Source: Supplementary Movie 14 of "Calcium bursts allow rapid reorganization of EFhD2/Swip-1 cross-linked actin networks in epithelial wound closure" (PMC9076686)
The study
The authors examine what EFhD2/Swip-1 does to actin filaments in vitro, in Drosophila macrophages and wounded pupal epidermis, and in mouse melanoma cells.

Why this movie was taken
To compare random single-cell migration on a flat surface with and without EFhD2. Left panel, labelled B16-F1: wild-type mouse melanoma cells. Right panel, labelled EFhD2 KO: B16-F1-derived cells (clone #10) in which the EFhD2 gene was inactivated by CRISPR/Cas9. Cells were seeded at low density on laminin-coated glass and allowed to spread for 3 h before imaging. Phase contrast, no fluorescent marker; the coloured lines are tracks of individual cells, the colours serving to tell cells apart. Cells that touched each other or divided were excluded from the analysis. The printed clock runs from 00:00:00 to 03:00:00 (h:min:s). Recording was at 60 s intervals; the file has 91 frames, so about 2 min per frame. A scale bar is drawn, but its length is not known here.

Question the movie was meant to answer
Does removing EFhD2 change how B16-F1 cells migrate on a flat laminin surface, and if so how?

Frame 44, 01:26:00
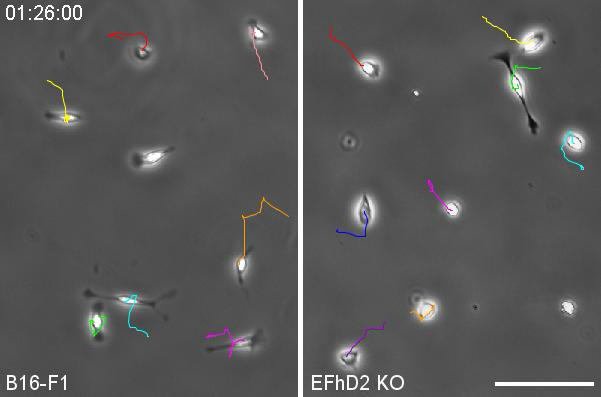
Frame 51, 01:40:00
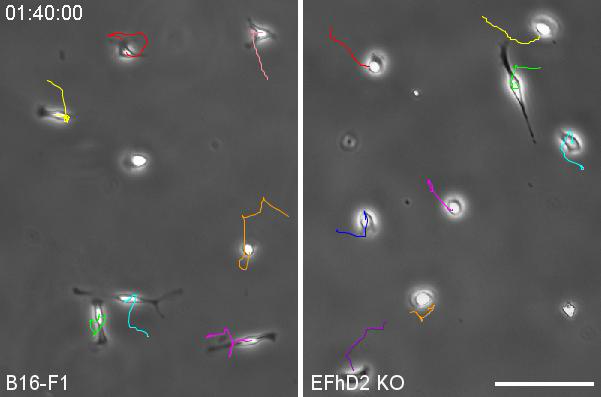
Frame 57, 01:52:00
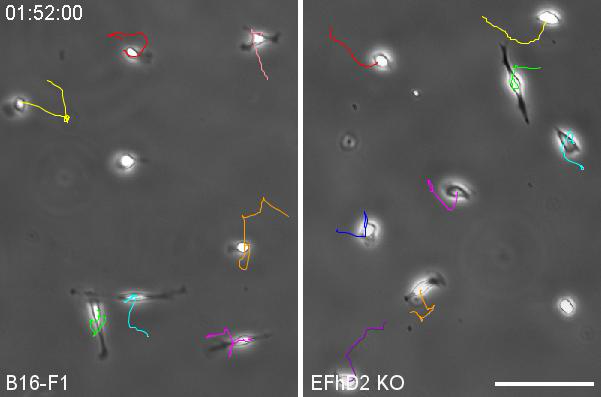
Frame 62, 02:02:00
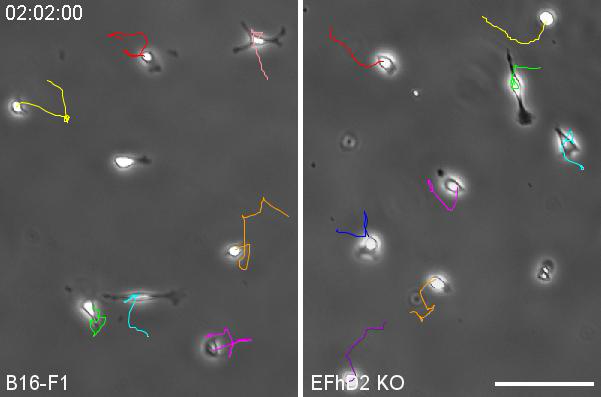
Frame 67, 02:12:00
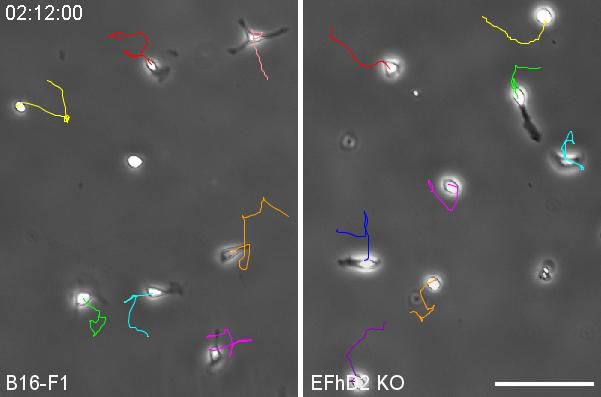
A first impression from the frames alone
A growth-cone-like thickening may travel out along a thinned process and rebuild a foot. The frames show the lower process as a thin taper by 01:36. It shortens somewhat up to 01:52, when a dark thickening lies along the shaft nearer the body. By 01:58 this is a dark wedge, and by 02:02 a fan sits at the tip with a narrower shaft behind it. The tip then regrows to about its former reach by 02:12, and the body slides toward it. My notes read this as a tip that re-spread in place, but the order of positions also fits an actin-rich swelling moving outward from the body. Established: neurites carry outward-moving growth-cone-like actin waves that re-spread the tip, and melanoma cells are of neural crest origin. Inference: this knockout cell may use a similar process, and EFhD2 would not be needed for it.

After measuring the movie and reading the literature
A swelling moves outward and rebuilds a foot
In one of six elongated melanoma cells examined, a knockout cell, a thinned arm shortened, then a broad swelling beside the cell body moved outward at about 1.8 µm per minute, reached the arm's tip and was followed by regrowth to its former reach; what drives this was not tested.

What cannot be tested comes first: no actin was imaged, the event was seen in one of six elongated cells, and no other movie shows these cells. The movement is seen; its cause and any link to EFhD2 are not.

In that knockout cell the lower process thinned to a taper 2-3 µm wide after its foot collapsed. Between frames 54 and 58 the tip withdrew about 20 µm while a swelling appeared beside the body. Dark area stayed constant at first, so retracting cytoplasm may have supplied the seed. Then, with the tip nearly still, the widest point moved from 19 to 33 px (about the same in µm) in eight minutes, 1.8-1.9 µm/min at all five thresholds, and a neck formed behind it. The fan grew to about 13 µm wide, and the tip advanced at 2.2-2.4 µm/min to its former reach as the body followed. Dark area doubled. A fixed speck moved less than 0.8 px. The first reader's suspicion of outward movement is therefore confirmed over simple widening at the tip.

The growth-cone reading is only partly supported. Neuronal waves have the same speed, a similar 15-20 µm tip retraction, and the same merging and regrowth. But in neurons the tip retracts as the wave leaves the soma; here the swelling waited at the base until retraction was over. A smaller swelling in the same process earlier moved inward and faded. Part of the measured step lies within a broad wedge, and the halo hides the base.

An ordinary restarted lamellipodium is somewhat more likely. The same cell had made a fan at its body that moved out leaving a thin shaft when no lower process existed (frames 28-43), its tip extending at about 2.0 µm/min, and the opposite foot was collapsing during the event. Against this, the tip regrowth is faster than the lamellipodia plotted for this clone (Fig. 6k), though the measures differ. Speed does not decide.

In the figure and passages examined, the source paper reports speed, displacement, lamellipodium width and edge protrusion, not this behaviour. The nearest paper opened, PMC5741660, describes the neuronal wave; PMC5372798 cites similar travelling fins in 3T3 fibroblasts on nanofibres. What is left as new is one unlabelled example in a melanoma cell on flat laminin. LifeAct imaging of two-ended wild-type and knockout cells at short intervals would decide.

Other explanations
Retracting cytoplasm piling up, then being pushed or drawn back out, without a self-driven zone: about 0.13. For: dark area is constant while the process shortens (to frame 57), and the swelling stays at the base during that time. Against: area then doubles and the swelling moves away from the body. Dark area in phase contrast is not volume, so this is not fully excluded.
Tip re-spreading in place: about 0.02. Against: the widest point starts about 16 px behind the tip and reaches it while the tip is nearly static.
Halo, drift, focus or overlay: about 0.03. Against: stable speck, five thresholds agree, coloured pixels filled before measurement, fan plain by eye.
Trigger by the neighbouring cyan cell, or by the yellow cell close to the upper foot in frames 40-50: not excluded.
Effect of EFhD2 loss: untestable, 1 knockout event and 0 wild-type events in few cells.

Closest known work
Nearest opened: PMC5741660 (passages): hippocampal neurons; waves start at the neurite base, travel 2-3 µm/min, the tip retracts 15-20 µm, merges and advances. Same: speed, retraction size, merging, regrowth. Different: cell type, labelled F-actin or membrane, 2-3 waves per hour, and the tip retracts while the wave is travelling.
PMC5372798 (passages): retraction begins as the wave leaves the soma; cites fin-like travelling structures in 3T3 cells on nanofibres (Guetta-Terrier 2015), so the kind is known outside neurons. That original was not found by search, the id I guessed was unavailable, and it was not read.
PMC4805541 (passages): waves widen the shaft; Rac1 activation at the base can start them.
PMC7374753 (passages): ruffles resembling cyclic actin waves in fibroblastic cells on fibres, 6.58 µm/min.
PMC13538037 (search opening only): soma-initiated actin oscillation in neurons.
Left as possibly new: one unlabelled example in a melanoma cell on flat laminin; no such report turned up in ten searches.

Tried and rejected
Fixed-axis kymograph, width profiles and front/rear/peak tracking: agree on outward movement. First drift test on unclear specks was unusable, replaced by a fixed speck. First kymographs of other cells were wrongly placed, redone. In-place tip spreading rejected. Simple pile-up rejected as sole cause, but kept as a possible first step. My first draft said the speeds lie in the knockout range: corrected, the swelling is near the top of the clone #10 points and the tip regrowth above them. My first draft also said the sequence matched neurons fully: corrected, because the swelling waited until retraction ended. Claims that EFhD2 affects this were dropped.

